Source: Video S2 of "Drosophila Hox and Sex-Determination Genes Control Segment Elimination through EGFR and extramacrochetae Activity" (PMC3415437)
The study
Adult Drosophila females have a seventh abdominal segment (A7) and adult males do not. The authors film living pupae to study how the posterior abdomen develops in each sex. The pupal epidermis contains large polyploid larval epidermal cells and small diploid histoblasts, the precursors of the adult epidermis.

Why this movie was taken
It is part of the basic description of the male posterior abdomen, in a pupa carrying only markers (His2A-RFP/en-Gal4 UAS-GFP). Green (GFP driven by en-Gal4) marks the posterior compartment of each segment; red (His2A-RFP) marks nuclei. Posterior is at the top, where the genitalia lie. Larval cells are recognised by their large size. Moving macrophages or hemocytes give a strong red signal and make histoblasts hard to see. Single panel, confocal maximum projections; the pupa is about 25–34 h after puparium formation. The stated interval is 10 min, but 74 frames would then last about 12 h, so the exact timing is unsure. No clock or scale bar is visible.

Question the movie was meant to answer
How do the segments of the male posterior abdomen and their cells behave during this period?

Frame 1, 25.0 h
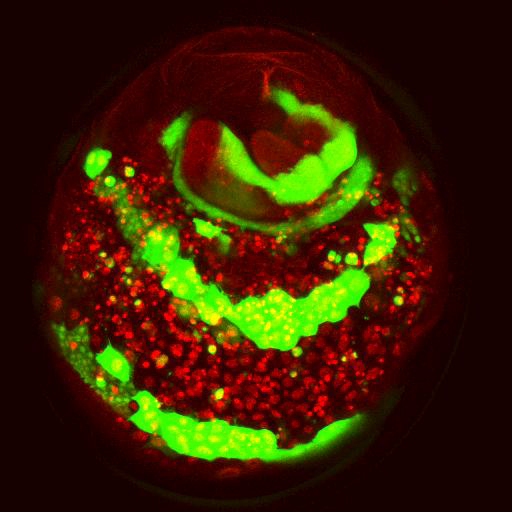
The male pupa's posterior abdomen is being rebuilt while still covered largely by its larval skin. Large polyploid larval epidermal cells form the old sheet. Diploid histoblasts divide, spread from lateral nests and replace these cells, which in other work leave the sheet by basal extrusion and apoptosis and are engulfed by hemocytes. GFP driven by en-Gal4 marks each posterior compartment and so gives a segmental ruler, while His2A-RFP lets nuclear size help separate the two populations. The movie can therefore show how the last segments change in a sex whose adult lacks A7.

At this point larval cells still dominate dorsally: two GFP bands of big, scalloped-edged cells cross the back, the more posterior one probably belonging to A7 and the next to A6, though the frame alone cannot settle this. Fainter GFP patches with finely packed nuclei at the flank are probably histoblasts that have not reached the midline. Isolated bright large cells and small round GFP-positive bodies suggest larval cell removal has begun, the bodies being either dying fragments or hemocytes that have engulfed them. Many small RFP-positive hemocytes obscure the epidermis. The genital primordium lies behind, with its own GFP arcs; in males it normally rotates around this stage, but a single frame cannot show that.

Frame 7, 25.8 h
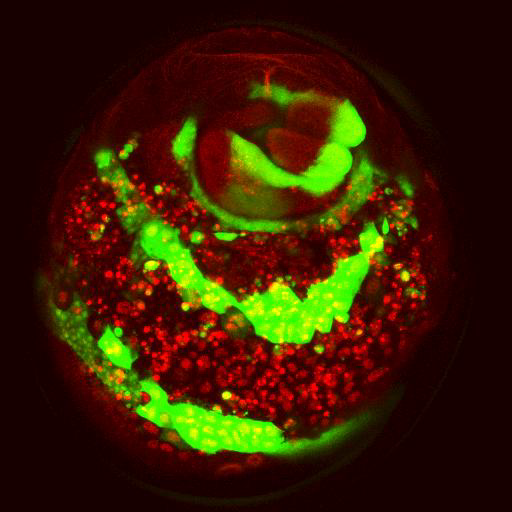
The posterior larval epidermis is losing cells at its edges while most of the dorsal sheet holds together. A lone GFP-positive larval cell between the more posterior band and the genitalia shrinks to a thin lens; from its place behind the probable A7 band it may be one of the last A8 larval cells. The large bright cell at that band's flank tip becomes smaller and dimmer. Beside the same band, a compact bright body appears about midway through the interval and then persists, probably a larval cell or fragment leaving the sheet. This fits apical constriction and extrusion, but a projection cannot show depth or caspase activity. The band's posterior margin also becomes notched as its cells change shape. The more anterior band stays largely intact, and both bands edge slightly toward the genitalia. The finely nucleated flank patches remain far from the midline, so histoblasts have not yet visibly replaced the dorsal larval cells.

The inner genital GFP arcs turn gradually relative to the outer arc, supporting the earlier suggestion of male genital rotation. In other work, this involves surrounding A8 tissue (PMC6338758).

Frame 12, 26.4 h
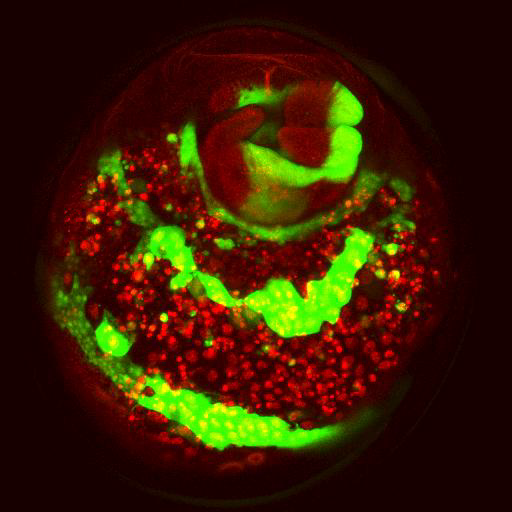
The posterior larval band, probably A7, is now losing cells from within one flank arm, so removal has moved beyond the isolated cells and band tips. A lobe bulges from the arm's anterior side near 26.0 h and breaks into rounded GFP-positive pieces by 26.2 h. The arm remains joined only by narrow necks on either side of a thin segment. That speed and blebbing suggest apoptotic extrusion and fragmentation. Dim, granular GFP patches lie beside the thinning stretches and toward the flank; they may be larval cells sinking out of the sheet, hemocytes loaded with debris or posterior-compartment histoblasts of the same segment, and the projection cannot separate these.

The midline part of this band and the more anterior band stay largely continuous, so loss is uneven. The isolated larval cell near the anterior flank rounds up, perhaps a prelude to extrusion, while the shrunken one beside the genitalia persists. The finely nucleated flank strip beside it enlarges by roughly a quarter and its far end reaches toward the genitalia, probably histoblasts spreading, though tissue turning into view could add to this. The anterior band shifts a little in the same direction. The inner genital arcs keep turning in one direction, strengthening the case for rotation.

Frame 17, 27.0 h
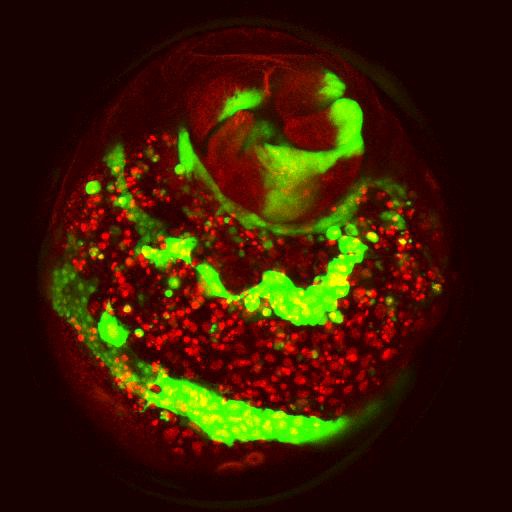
Larval cell death has spread from one flank arm of the posterior band to both, and the band is now coming apart. The weakened arm loses its link to the adjoining thin segment by 26.9–27.0 h, leaving a ragged cluster, while the pieces beside it scatter into smaller round bodies. On the opposite arm, a round GFP-positive body buds near the tip at 26.5 h. Fragments then collect in the posterior notch and largely clear by 27.0 h, as rounded cells or blebs line the arm and the midline block's anterior margin. Such rapid rounding and clearance fit apoptosis followed by hemocyte engulfment, though uptake itself is unresolved.

The shrunken cell beside the genitalia is no longer distinguishable and has probably been removed. The isolated flank cell persists with a pointed edge, so its rounding was not immediate extrusion. The anterior band remains largely whole, suggesting segment-dependent timing, and keeps drifting toward the genitalia. The finely nucleated flank strip enlarges by a further fifth or so, extending toward the genitalia past the isolated cell; this fits histoblast spreading along the flank rather than toward the midline. Genital rotation continues in the same direction, now faster.

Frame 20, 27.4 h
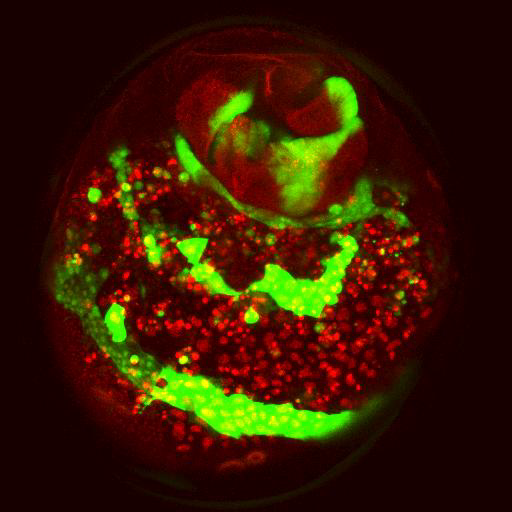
Larval cell removal continues to dismantle the posterior band one cell or small cluster at a time. The ragged cluster on the weakened arm splits, leaving a dimmer lump toward the flank and a compact cell that rounds up by 27.2 h, then turns triangular by 27.4 h. Its point now meets the neighbouring thin segment, so the break noted at 27.0 h was not a lasting separation, although a projection cannot prove that the junctions are intact. This shape change suggests tension from a remaining or renewed attachment, which does not exclude that the cell is already dying.

Near the midline, a rounded GFP-positive body comes away from the band's anterior margin and becomes a detached teardrop, probably an extruded larval cell or a hemocyte carrying its remains. The small bodies beside the ragged cluster disappear, and the opposite arm narrows as rounded cells clear from its tip, consistent with phagocytic removal.

The isolated flank cell narrows as the finely nucleated histoblast strip broadens around it and fills in toward the anterior band's end. The anterior band still holds and keeps shifting toward the genitalia. Genital rotation continues.

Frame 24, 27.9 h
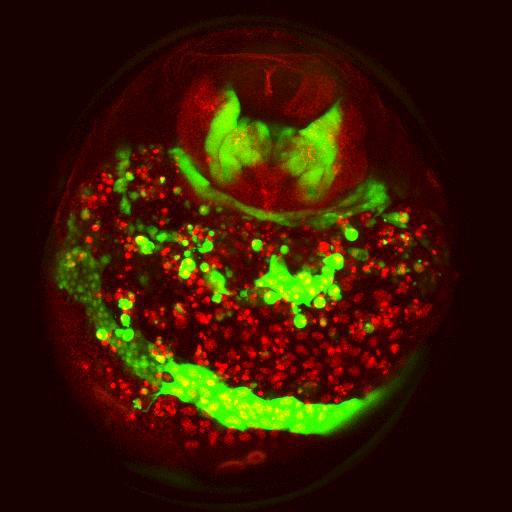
Larval cell death accelerates, and the posterior band breaks from a joined sheet into islands. The triangular cell stretches at 27.5 h, then breaks into a cluster of round GFP-positive bodies by 27.6–27.8 h, so its stretching came only shortly before its fragmentation. The adjoining thin segment shrinks, and its thread to the midline block thins until it is barely visible by 27.8 h. The opposite arm beads into rounded cells and sheds a sphere at its tip, while another body buds from the block's anterior margin and hangs on a narrow neck. Such blebbing within two or three frames fits apoptosis; RFP-positive cells crowding the remains are probably hemocytes.

The isolated flank cell also fragments, so death is not confined to the posterior band. It lies over or beside the histoblast strip, which has been enlarging around it and has roughly doubled in visible area since 25.0 h; local displacement by histoblasts is therefore plausible, though contact alone cannot prove it. The strip now runs into the anterior band's flank end. That band remains continuous, with a thin process at its head-facing corner, and continues toward the genitalia. Genital rotation is now near its fastest and brings the inner arcs nearly symmetrical about the midline.

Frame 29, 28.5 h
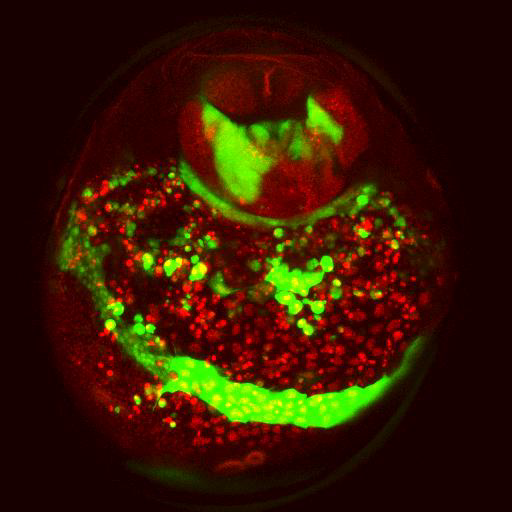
Larval cell death now reaches the core of the posterior band: the midline block narrows from both flanks as its edge cells round up and peel off. The body that hung from its anterior margin separates by 28.1 h and persists as a detached pair. More cells then bead out along that margin, and the opposite arm is reduced to a few spheres. The inward progression suggests that cells become vulnerable as they lose neighbours, though staggered death timing would look similar.

The thin segment dims and curls into a crescent, still tied toward the block by a faint thread from 28.2 h. On the weakened arm, fragments are replaced by compact round bodies with overlapping GFP and RFP, either condensed dying cells or hemocytes loaded with debris. Farther out on that flank, the dim granular GFP strip behind the band breaks into pieces, so whichever cells it held, dying larval cells or A7 histoblasts, can no longer be followed as a tract.

The anterior band stays continuous, reinforcing its later timing, and moves further toward the genitalia. Its flank histoblast strip shifts the same way while fragments of the isolated cell stay on its inner edge. Genital rotation carries the inner arcs past symmetry; one broadens in view as the other recedes.

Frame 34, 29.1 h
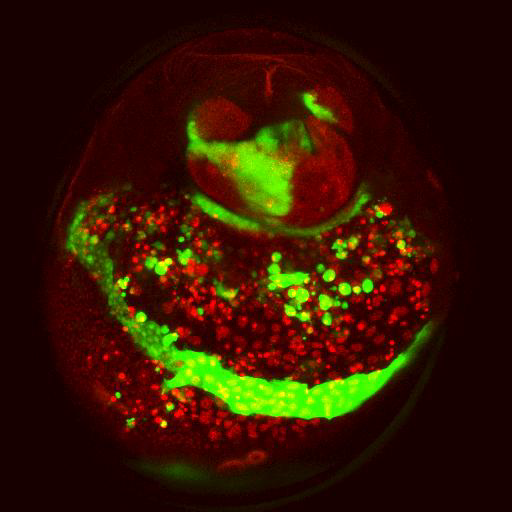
Larval cell death has now almost dismantled the posterior band's midline block. The block first shrinks to a compact spindle while spheres peel from its anterior and flank edges (28.6–28.9 h). Near 29.0 h the core itself beads, leaving only a small bar among scattered round bodies by 29.1 h. This late collapse of the core fits the inward progression noted earlier, without showing whether lost neighbours or a timed programme triggers it. The thin segment's crescent still persists, smaller.

As the cells disappear, the territory they occupied shortens by about a tenth from both ends: the outer genital arc, which had drawn back until about 28 h, moves toward the head while the anterior band continues toward the genitalia by a similar amount. Probably the sheet contracts as dying cells are extruded, although genital movement or tilt could contribute to the arc's share.

The anterior band stays continuous, its flank end merging with the finely nucleated GFP strip, probably histoblasts of the same posterior compartment. Bright rounded bodies along this strip are mainly the lingering remains of the isolated larval cell that fragmented there, so debris is cleared slowly even beside histoblasts. Genital rotation continues, bringing the broader inner plate toward the midline.

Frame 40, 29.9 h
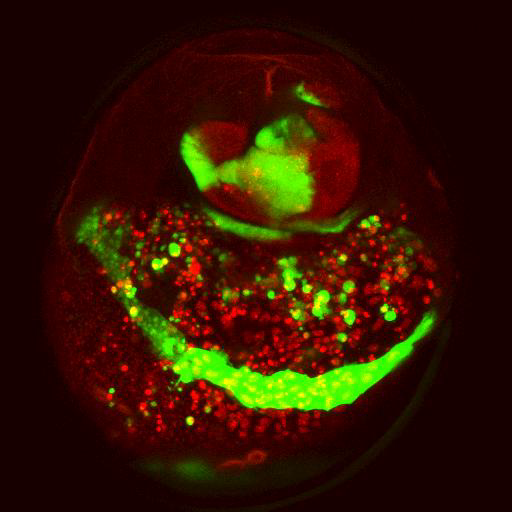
Larval cell death finishes breaking up the posterior band, and clearance of its remains now dominates. The midline bar holds together until about 29.5 h, rounds into two lobes by 29.6 h and is a small ragged cluster by 29.9 h. The long-lived crescent dims and crumbles into specks after 29.5 h. Fewer, clumped GFP-positive bodies remain among many RFP-positive cells, consistent with hemocytes engulfing debris, though uptake is still unresolved.

The territory keeps shortening from both ends, with the anterior band moving toward the genitalia and the outer arc still advancing slightly toward the head. Nuclei just behind that band become more closely packed, so the intervening tissue is probably contracting, although crowding hemocytes could give the same impression. The finely nucleated flank strip, which until now mainly lengthened along the flank, shifts inward at both ends as the anterior band's adjoining end retracts and loses its spike: histoblast advance, passive pulling or both.

Genital rotation continues in the same direction but has begun to slow. The outer arc kinks into two overlapping parts, suggesting that the surrounding tissue is being sheared.

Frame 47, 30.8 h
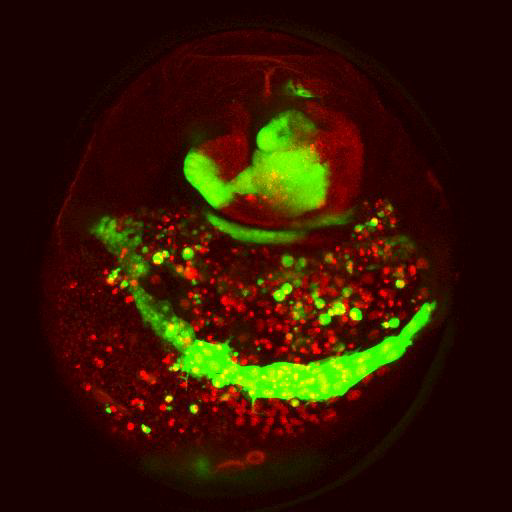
Posterior larval debris is now being cleared slowly, while the front of larval cell loss appears to reach the anterior band. The last ragged midline cluster resolves into separate spheres by 30.5 h. Several of these GFP-positive bodies stay bright and regroup among RFP-positive cells, so their breakdown lags well behind the cells' fragmentation; those with overlapping RFP may be hemocytes carrying debris.

At the anterior band's junction with the finely nucleated flank strip, rounded GFP-positive bodies bulge out at 30.0-30.2 h and are largely gone by 30.5 h, suggesting that larval cells are being lost there. The remaining edge then grows thin spikes, probably retraction fibres or protrusions of cells changing their contacts. The strip moves further inward with this junction, strengthening the case for histoblast advance, although its outer end shifts inward too, so pulling remains possible.

The rest of the band stays continuous and keeps moving toward the genitalia, further shortening the intervening territory. Genital rotation continues in the same direction.

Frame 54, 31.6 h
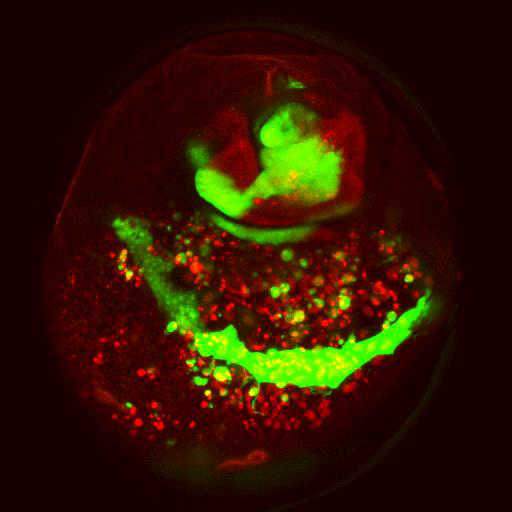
Larval cell death has now clearly entered the anterior band, beginning where it meets the finely nucleated flank strip. Its head-facing margin there blebs and perforates at 31.0 h, sheds GFP-positive pieces by 31.2 h, and by 31.6 h leaves a cluster of separate round bodies, some overlapping with RFP-positive nuclei or hemocytes. The rest of the band stays joined, so loss begins at the histoblast border. The flank on the head side of this corner is almost free of large larval nuclei and has only a dim, fine nuclear texture, probably GFP-negative histoblasts of the anterior compartment, so larval cells here may be pressed from two sides. That fits local displacement by histoblasts, although a timed programme cannot be excluded. The strip becomes a smoother, more continuous tract and shifts inward as the larval edge retreats, but its outer end follows, so advance and pulling probably both contribute. At the opposite flank the band's tip thins and turns jagged beside a dim, blurred GFP patch that is too far out of focus to identify.

A thin thread on the head-facing margin lengthens and curls, probably a retraction fibre left as the band keeps moving toward the genitalia. Behind the band, several bright spheres dim or disappear, consistent with continuing clearance. Genital rotation continues more slowly, bringing another dim GFP patch into view.

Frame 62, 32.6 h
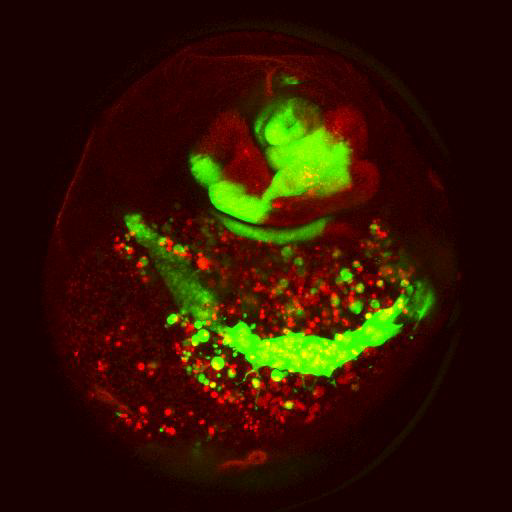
The anterior band is now losing larval cells from both flanks, so its removal, like the posterior band's, proceeds toward the midline. At the histoblast strip, its end retracts further and narrows to a thin neck by 32.6 h, surrounded by detached GFP-positive spheres. The opposite tip frays from about 32.0 h and breaks into rounded bodies by 32.5–32.6 h. Just beyond it, the dim GFP patch brightens, sharpens and broadens as tissue comes round the flank; its streaky texture lacks the fine nuclei of the histoblast strip, so it is more likely larval tissue of the same band. Histoblasts are therefore not visible at that end, and displacement by them can be argued only for the first. A sphere also bulges from the head-facing margin near the midline from about 32.0 h and is almost detached by 32.6 h, away from the GFP-positive strip, so contact with GFP-positive histoblasts cannot explain every loss; GFP-negative histoblasts on the head side remain possible.

The flank strip again shifts inward at both ends, leaving advance and pulling unresolved. The band's core remains continuous and moves steadily toward the genitalia; some midline debris dims as clearance continues. Genital rotation also continues slowly, bringing the lateral GFP patch more fully into view.

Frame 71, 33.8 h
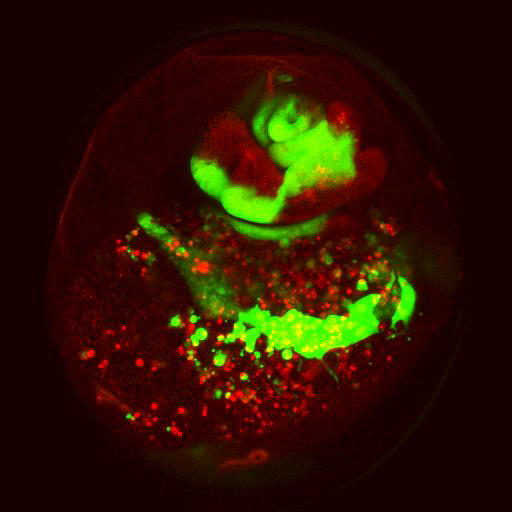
Larval cell death keeps eroding the anterior band from both ends, while its midline core holds. At the histoblast strip, the narrow neck gives way to a lobed edge that perforates from about 33.2 h and is breaking into rounded GFP-positive bodies by 33.8 h. The strip's inner end broadens and moves further toward the midline than its outer end, which is better evidence for histoblast spreading than before, though pulling probably still contributes.

At the opposite flank, the joining cells are lost: a gap containing RFP-positive bodies opens, crossed only by thin GFP strands. The patch beyond it comes into focus as a smooth, spiked crescent as bright as larval cells, which confirms it as an isolated larval remnant rather than histoblasts as far as this projection can.

The core moves toward the genitalia faster than in earlier intervals, trailing a lengthening thread, probably a retraction fibre, from its head-facing margin. The outer genital arc barely moves, so band displacement accounts for almost all of the shortening. Some midline debris fades. Genital rotation has slowed to a fraction of its earlier rate, so the band's acceleration does not simply follow the turning of the genitalia.

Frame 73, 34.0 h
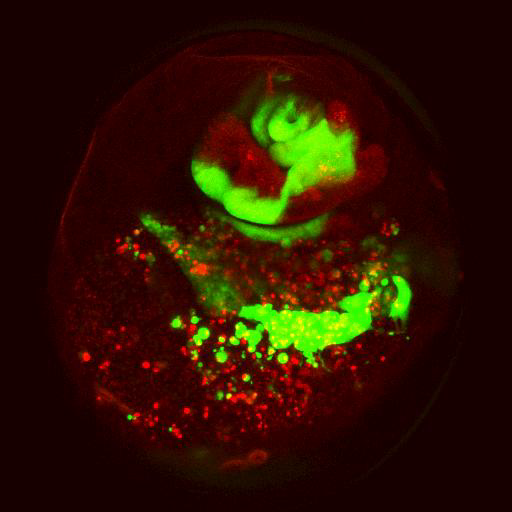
Larval cells are still being shed from both ends of the anterior band, while its midline core survives to the end of the movie. Beside the histoblast strip, the perforated edge separates into a cluster of rounded GFP-positive bodies by 34.0 h, completing the break-up that began in the previous interval. Across the opposite gap, the GFP strands give way to small spheres, and the crescent narrows, supporting its reading as a larval remnant rather than histoblasts.

On the core's head-facing margin, near the midline, the long thread shortens and frays as a beaded protrusion forms at its base. This is probably a retraction fibre losing its anchorage beside a blebbing cell, so death may also be starting away from the visible GFP-positive histoblast border.

The histoblast strip and genitalia barely move over these two frames. The movie therefore ends with the posterior band dismantled and its territory shortened, but with replacement of the anterior band unfinished.

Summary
The male posterior abdomen replaces its larval epidermis segment by segment while the genitalia rotate behind it. At 25.0 h large larval cells form two en-GFP bands, probably A7p and A6p; a lone cell behind them, perhaps an A8 remnant, is gone by 27.0 h. From 25.8 h cells in the posterior band round up, bleb and fragment, which fits apoptosis. Loss runs from both arms to the midline core, which breaks up at about 29.0–29.9 h. GFP-positive bodies then dwindle among hemocytes, which probably engulf them.

The anterior band starts later, clearly by 31.0 h, where it meets a strip of small-nucleated cells that are probably histoblasts. Its other end follows from about 32 h, but its core survives at 34.0 h. The strip roughly doubles in visible area by 27.9 h, then moves inward by spreading, pulling or both. The anterior band shifts toward the genitalia from the start, fastest at the end, and the midline distance between them shrinks by about two-thirds. The inner genital arcs turn in one direction, fastest near 28 h and several times slower by 33–34 h. Clock times are nominal because the frame interval is unsure.

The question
The movie answers it partly. Larval behaviour is clear: the posterior band is removed before the anterior one, each from the flanks toward the midline (27.0, 29.1, 31.6 and 34.0 h), and the anterior band approaches the genitalia (compare 25.0 with 34.0 h). Histoblast behaviour is clear only for one flank strip, which enlarges along the flank from 25.8 to 27.9 h and moves inward from 29.1 to 34.0 h. The fate of A7 histoblasts is not shown, because hemocytes hide nuclei and anterior compartments lack GFP. Band identities are inferred; in the companion movie of a later male (Video S3), the corresponding band ends against the genitalia and is called A6p. Losing larval A7 cells is not the same as losing adult A7: larval cells are replaced in every abdominal segment. The movie ends too early to show A7's disappearance, and without a female it cannot show what is male-specific.

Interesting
1. The anterior band moves toward the genitalia both before and after the posterior band fragments, and fastest when that band is gone and rotation has slowed (32.6–33.8 h). Intact posterior larval GFP cells and fast rotation are therefore not needed to pull it. Remaining epithelium may contract, or histoblasts may push. The displacement is clear, the cause is not. Laser cuts ahead of and behind the band, with a membrane marker, would test this.

2. A dim, granular GFP strip extends from the posterior band's flank at 25.0 and 27.0 h but breaks up by about 28.5 h. It may be sinking larval cells or debris, or A7p histoblasts, which Video S1 shows as a small nest beside A7a that has fused with it by about 27 h; the strip might merge or leave the sheet. My confidence is low. Histoblast-specific lineage labelling with depth-resolved imaging in both sexes would decide.

3. Larval cells also bleb on the head-facing margin near the midline, away from GFP-positive histoblasts (32.0–32.6, 34.0 h). A timed death programme could explain this, as could GFP-negative histoblasts, which probably form the finely textured flank on the head side. In anterior segments, other work links late larval cell death to a switch from isolated to clustered apoptosis as endocytosis and EGFR signalling fall (PMC11472926). I am moderately sure of the blebbing. A caspase sensor with all histoblasts labelled, plus histoblast ablation, would separate these.

